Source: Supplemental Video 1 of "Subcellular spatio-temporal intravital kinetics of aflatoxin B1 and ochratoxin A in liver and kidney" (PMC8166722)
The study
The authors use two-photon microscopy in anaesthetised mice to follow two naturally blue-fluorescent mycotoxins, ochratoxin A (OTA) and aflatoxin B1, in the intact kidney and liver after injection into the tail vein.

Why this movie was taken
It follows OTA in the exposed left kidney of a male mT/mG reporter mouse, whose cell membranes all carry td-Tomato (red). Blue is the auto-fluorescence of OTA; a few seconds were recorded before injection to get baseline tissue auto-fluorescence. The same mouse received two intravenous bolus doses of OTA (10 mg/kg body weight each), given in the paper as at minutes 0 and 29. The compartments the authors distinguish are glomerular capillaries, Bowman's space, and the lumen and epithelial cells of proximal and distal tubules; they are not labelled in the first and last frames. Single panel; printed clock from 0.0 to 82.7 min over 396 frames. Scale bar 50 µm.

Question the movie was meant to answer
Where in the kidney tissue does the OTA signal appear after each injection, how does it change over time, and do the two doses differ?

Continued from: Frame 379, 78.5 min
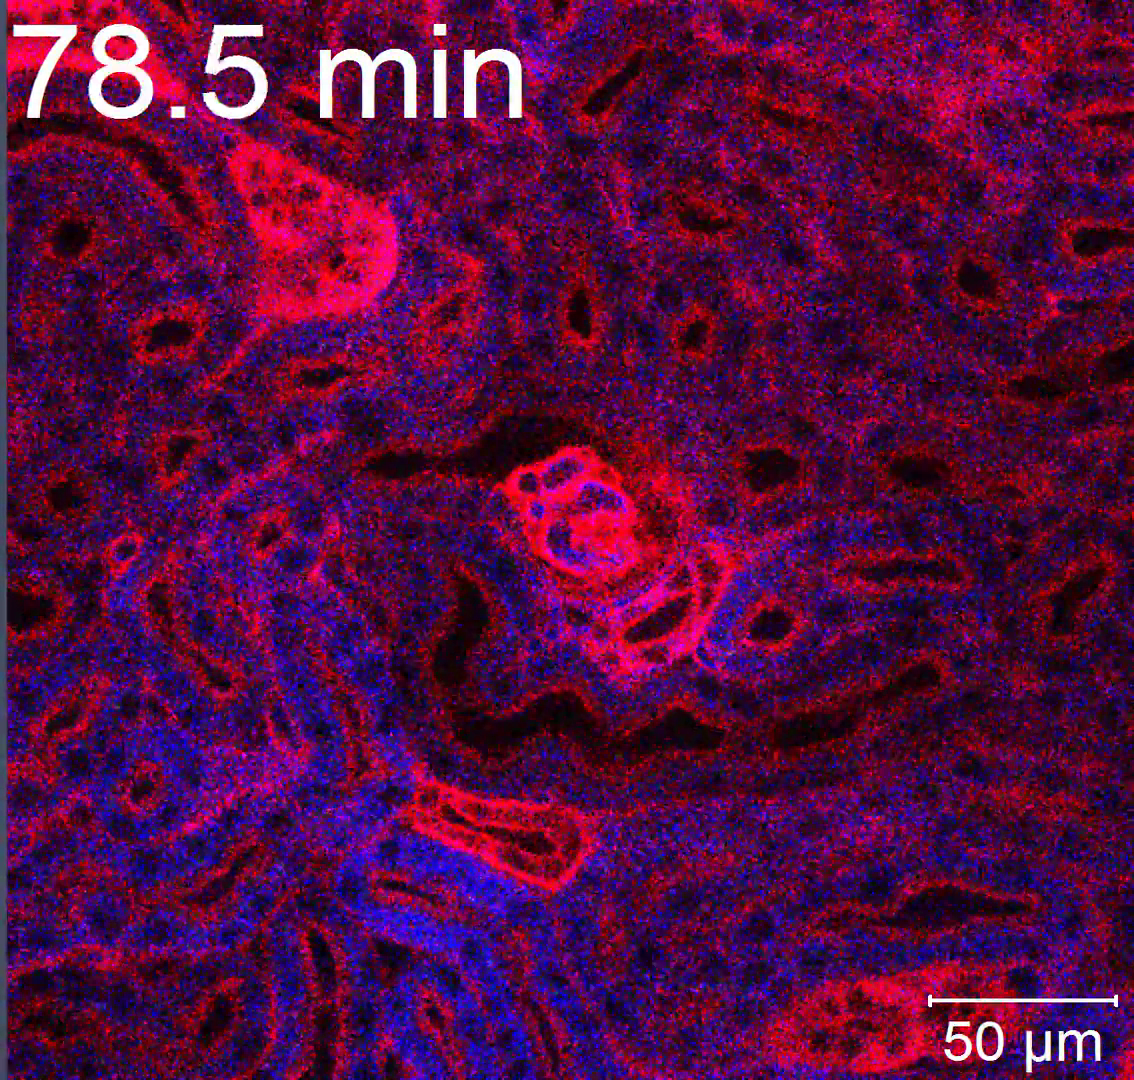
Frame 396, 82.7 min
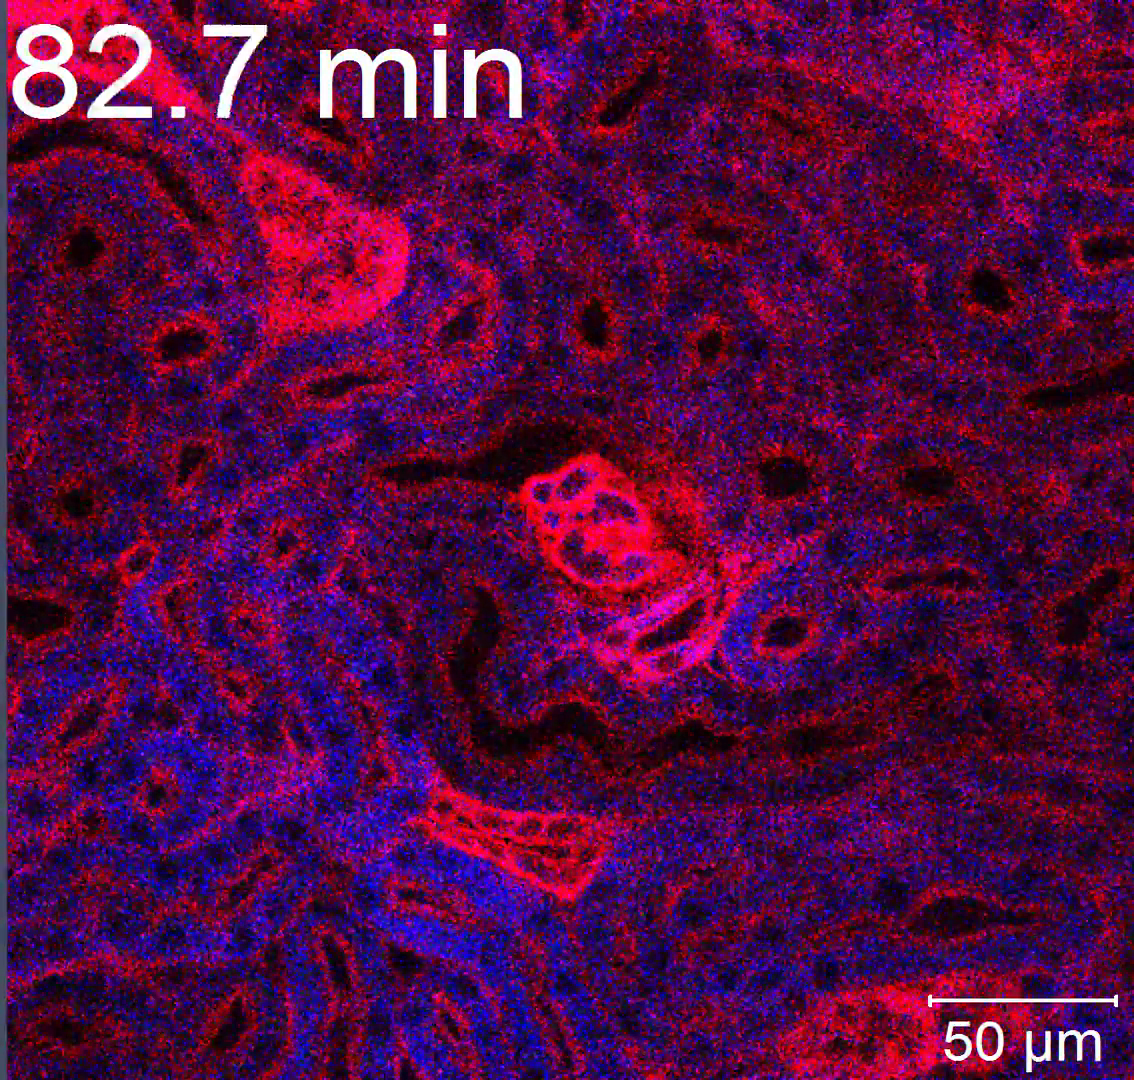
The strong accumulators dip to nearly weak-tubule level and then partly recover, almost 53 minutes after the second pulse. Their cytoplasm dims further until about 80.2 min, then the lower coils, the long tubule leading to the td-Tomato-rich segment and the epithelium around that segment brighten again, and by 82.2 min have regained about half of what they lost since 77.2 min. Plasma signal in the glomerular loops and the td-Tomato signal do not rise with them, and weak tubules dip and recover far less. A change in detection alone is therefore a poor explanation, and although the section shifts somewhat in depth, larger shifts earlier changed these cells less.

No new dose is described, but plasma still holds OTA, so cells could reload after a short failure of uptake or a burst of leak, for example from a passing fall in perfusion or cell energy. A transient change in cell pH could mimic this. These are guesses, and some of the swing may still be optical. Narrowing of the winding lumen is equally ambiguous.

OTA remains in the glomerular capillary loops, while Bowman's space and lumens stay dark. Both doses followed one pattern: brief filtration, selective epithelial loading probably from blood, then release. The second load was larger in the slow coils and lasted longer, fitting prolonged supply, saturated efflux or impaired export. The movie shows neither the exit route nor obvious structural injury.

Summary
Kidney cortex filters blood at the glomerulus, while tubule cells exchange solutes with both filtrate and surrounding capillaries. Each OTA bolus (signal from about 0.3 and 30.0 min) lit glomerular capillaries and peritubular vessels, then within about 2 s Bowman's space and the winding, probably early proximal, lumen, and seconds later the lumens of many other tubules. These lumens largely cleared within half a minute, and their walls gained little. A different set of tubules, whose lumens showed no pulse, concentrated OTA in their cytoplasm, which favours uptake from blood, probably through basolateral OATs.

After dose one, the tubule beside the glomerulus faded from about 2.8 min. The slower coils followed, and only a residue remained at 25 min. After dose two the same tubules reloaded, the slow coils more heavily than before. The fast group faded from about 33.2 min, but the slow group stayed strong at 40.5 min and well above its neighbours at 77 min. It then dipped steeply to about 80.2 min and partly recovered by 82.2 min. OTA persisted in glomerular capillary loops, probably albumin-bound. Tubule walls looked intact throughout.

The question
Mostly answered. OTA appears first in glomerular capillaries and probable peritubular vessels, next in Bowman's space and the winding lumen, then in other weak-tubule lumens, and builds up in selected tubule epithelium (0.6–3.5 and 30.2–36 min). Epithelial load later falls while plasma signal persists. Both doses follow the same route, give a similar luminal pulse and sort into the same tubules. They differ in load and retention: signal above baseline in the slow coils peaked about a fifth to a half higher after dose two, later (roughly 4–6 rather than 3 min after the pulse), and took about 40 min instead of about 6 to fall halfway to its level just before dose two. The fast group peaked little higher in places and fell less quickly too. Not resolved are the exit route, absolute amounts and segment identity: the accumulators may be later proximal or more distal. Small depth shifts and saturation of the brightest cells limit exact comparisons.

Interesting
1. Slow and fast unloaders kept broadly the same order after both doses. Stable segment differences in efflux or intracellular binding could explain this. The pattern is fairly certain, its cause is not. Staining the imaged region for segment markers, OAT1/3, Mrp2 and BCRP, or imaging with probenecid, would test it.

2. Tubules that visibly received filtered OTA loaded least, and those with no luminal pulse loaded most. The pattern repeats with both doses and is fairly certain. Other intravital work also found strong loading in tubules whose lumens filled later, but proposed uptake from the lumen [PMC9525345]. Here loading began with lumens dark, so blood is the likelier source, though dilute filtrate is not excluded. Microperfusing OTA into single lumens would help.

3. Dose two cleared more slowly, and a higher peak alone would not explain this with first-order efflux. Photobleaching is also unlikely to set the rate, since the same cells were imaged equally often. A larger free plasma pool, saturated efflux or impaired export are all possible. Measuring free plasma OTA over time, comparing one 20 mg/kg dose with split doses, and testing export of another organic anion after dose one could separate them.

4. The steep dip and partial recovery after 77 min affected loaded cells most, while plasma OTA stayed nearly level. A passing loss of uptake, a leak or a pH effect on fluorescence are guesses. I am moderately sure it is not only optical. Recording blood flow and cell pH alongside OTA would test it.

